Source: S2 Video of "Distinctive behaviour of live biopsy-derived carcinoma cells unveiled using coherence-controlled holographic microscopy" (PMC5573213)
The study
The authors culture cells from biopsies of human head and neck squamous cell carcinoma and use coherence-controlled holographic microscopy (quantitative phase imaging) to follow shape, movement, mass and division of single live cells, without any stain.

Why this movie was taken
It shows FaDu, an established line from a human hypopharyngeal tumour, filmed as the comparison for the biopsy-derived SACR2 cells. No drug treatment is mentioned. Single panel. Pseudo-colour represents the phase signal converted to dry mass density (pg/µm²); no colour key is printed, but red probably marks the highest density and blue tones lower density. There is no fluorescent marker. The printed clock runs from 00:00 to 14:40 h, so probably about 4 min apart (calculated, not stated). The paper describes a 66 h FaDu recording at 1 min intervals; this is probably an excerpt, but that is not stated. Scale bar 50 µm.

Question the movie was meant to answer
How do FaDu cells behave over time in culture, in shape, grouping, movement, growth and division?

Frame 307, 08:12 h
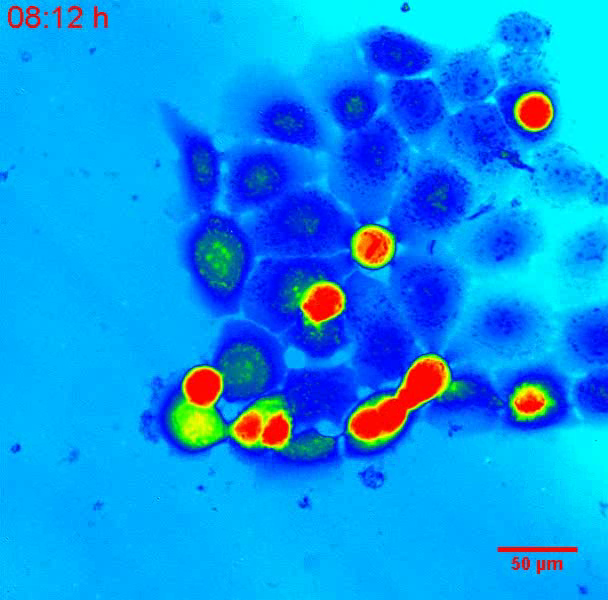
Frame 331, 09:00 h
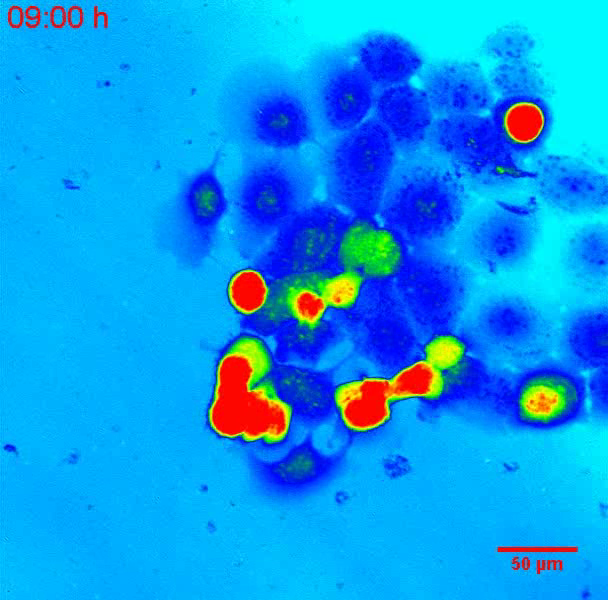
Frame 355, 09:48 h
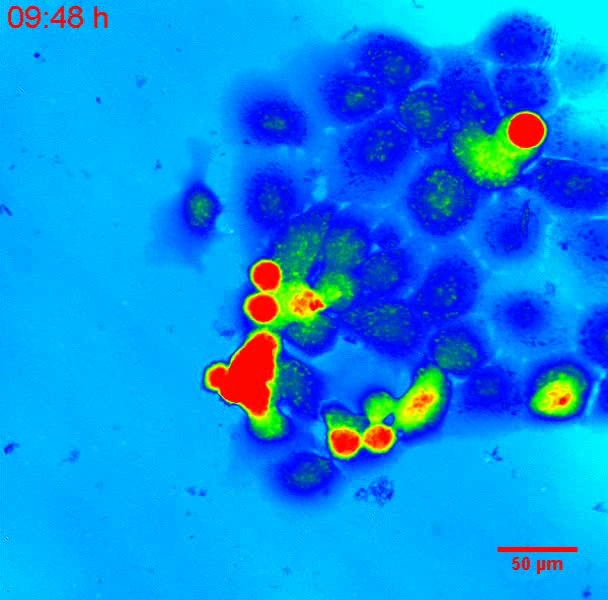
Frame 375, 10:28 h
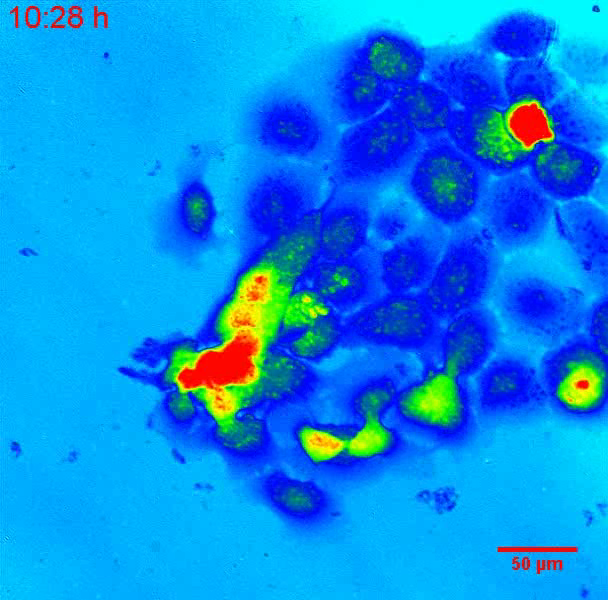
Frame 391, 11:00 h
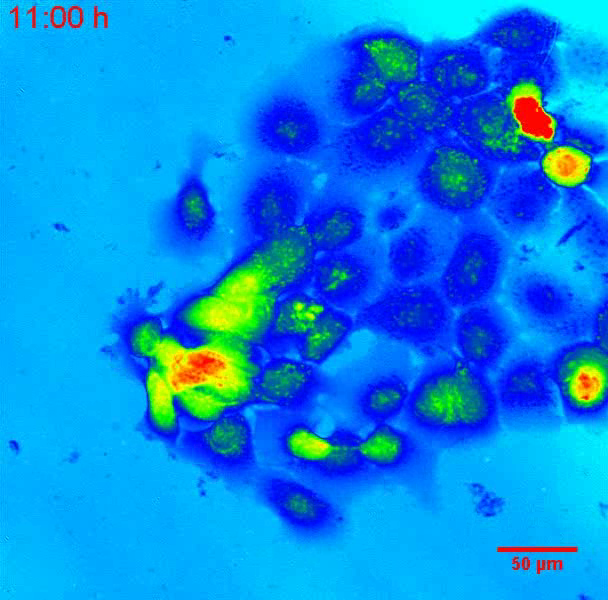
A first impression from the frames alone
A division with two visible chromosome bands yields a third, undersized cell that survives. Seen: the plate-bearing cell parts two dense bands into two lobes at about 08:24 h, and a third small lobe without a clear band pinches off by 08:32 h. It merges with the sisters, then appears from about 10:14 h as a very small flat cell with a dense centre, still present at 14:40 h. Inference: this could be a small third daughter with a partial genome, a nucleus-free cytoplast, or a large bleb that stayed attached. Its survival for more than 4 h separates it from a transient bleb. Known: multipolar figures occur in head and neck carcinoma lines, but two bands do not by themselves show a multipolar spindle.

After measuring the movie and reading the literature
A dividing cancer cell seems to leave a third
In one of seven throat-cancer cell divisions that could be scored, a third small lobe without a visible chromosome band pinches off, merges back, and a tiny flat cell then appears at the same place and stays for over four hours, probably (but not provably) the same body.

This is one event, 1 of 7 scored divisions in the main movie. The tests that would settle its meaning, a DNA, spindle and membrane marker, cannot be run on this film, so what the small cell contains and what caused the extra furrow are untested.

What is seen: one FaDu cell rounds up, forms a bar-like metaphase plate and separates two dense bands at 08:24. Within four minutes a third lobe bulges at one end of the cleavage plane, and by 08:32 dark furrows lie between it and both sisters. It is about 10-11 um across and holds about 9-13% of the summed pseudo-colour value, a rough figure because the colour conversion is assumed and the sum is not conserved. The lobe shows no dense band, only a small dense spot at frame 318.

Necks then rejoin it to both sisters, and outlines are lost from about 08:54 to 09:40. A dense ridge and small ring mark the lobe's site for part of that time, a border against the lower sister forms at about 09:42-09:54, and a small flat cell is clearly outlined by about 10:02-10:18. It remains to 14:40. No small cell was there in the sampled earlier frames, and none arrives in any frame from 299 to 361.

What is inferred: that the lobe and the small cell are the same body, about 80%. A simple transient bleb is then unlikely. The plate and two bands favour ectopic or tripolar furrowing around chromatin-poor cytoplasm, about 45%. Against this stand the dense spot, a kinked left band, the ring, the dense centre and an apparent, unreliable rise in the small cell's summed value; a small true chromosome set remains at about 30%.

The other six scored divisions gave two bodies; one crowded cluster was unresolved. The SACR2 movie was only sampled coarsely. The source paper's passages and Figures 3 and 7 do not report it.

Three-way divisions, loss of chromosomes and re-fusion of daughters are described in cancer cells (PMC3071733; PMC2289843), and multipolar figures occur at 4-8% in some head and neck lines (PMC2376110). What is left as new is a single unlabelled example of an unequal, band-free lobe that merges and is followed by a persisting tiny cell; the exact sequence did not turn up in ten searches or fewer. I score it as a new case of a known kind.

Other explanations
1. True tripolar division with a small third chromosome set, about 30%. For: three bodies, known in head and neck tumour lines; dense spot, kinked band, dense centre. Against: bar-like plate, no third band; a band seen end-on or below resolution is not excluded. 2. Lobe fused permanently into a sister, the small cell budding off later or being that sister's flat edge, about 15%. For: merged outlines at frames 328-351. Against: ridge and ring stay at the lobe site and a border forms there. 3. A pre-existing small cell under the mother, about 5%. Against: none in the sampled frames 61-309. 4. An incoming cell or display artefact, about 5%. Against: no arrival in every frame 299-361, no repeated frames.

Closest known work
Nearest: PMC3071733 (opened, passages): tripolar divisions of chrysotile-treated cultured lung cancer cells give three daughters that stay separate or fuse during cytokinesis. Same: three bodies and re-merging. Differs: induced, spindle labelled, no undersized band-free third body in the passages read. PMC2289843 (opened, passages): multipolar mitoses give daughters with unequal sets, including none of a probed chromosome; DNA labelled. PMC2376110 (opened, passages): tri-, tetra- and hexapolar figures at 4-8% in four of eight head and neck tumour lines, fixed cells, no fate. PMC10858565 (opened, only the abstract returned): non-mitotic budding and fission; here the lobe arises in mitosis. PMC4773363, PMC9957731 and PMC5438690 were seen only as search openings. Left as new: one unlabelled FaDu example of an unequal, band-free third lobe that merges and is followed by a persisting tiny cell.

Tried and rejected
Repeated or spliced frames: none in 61-501. Late mass growth of the small cell: values 164-292 by one method and 254-384 by another where not merged (9685 where merged), both background-dependent, not used. Late small-to-lower-neighbour ratios of about 8-15% at frames 380-410 not used because the neighbour's region includes other cells. Drift by phase correlation failed after frame 360, so the cell was tracked directly. A cluster with three dense bodies (frames 325-371) could be a second case or two daughters beside a neighbour; unresolved and not counted.

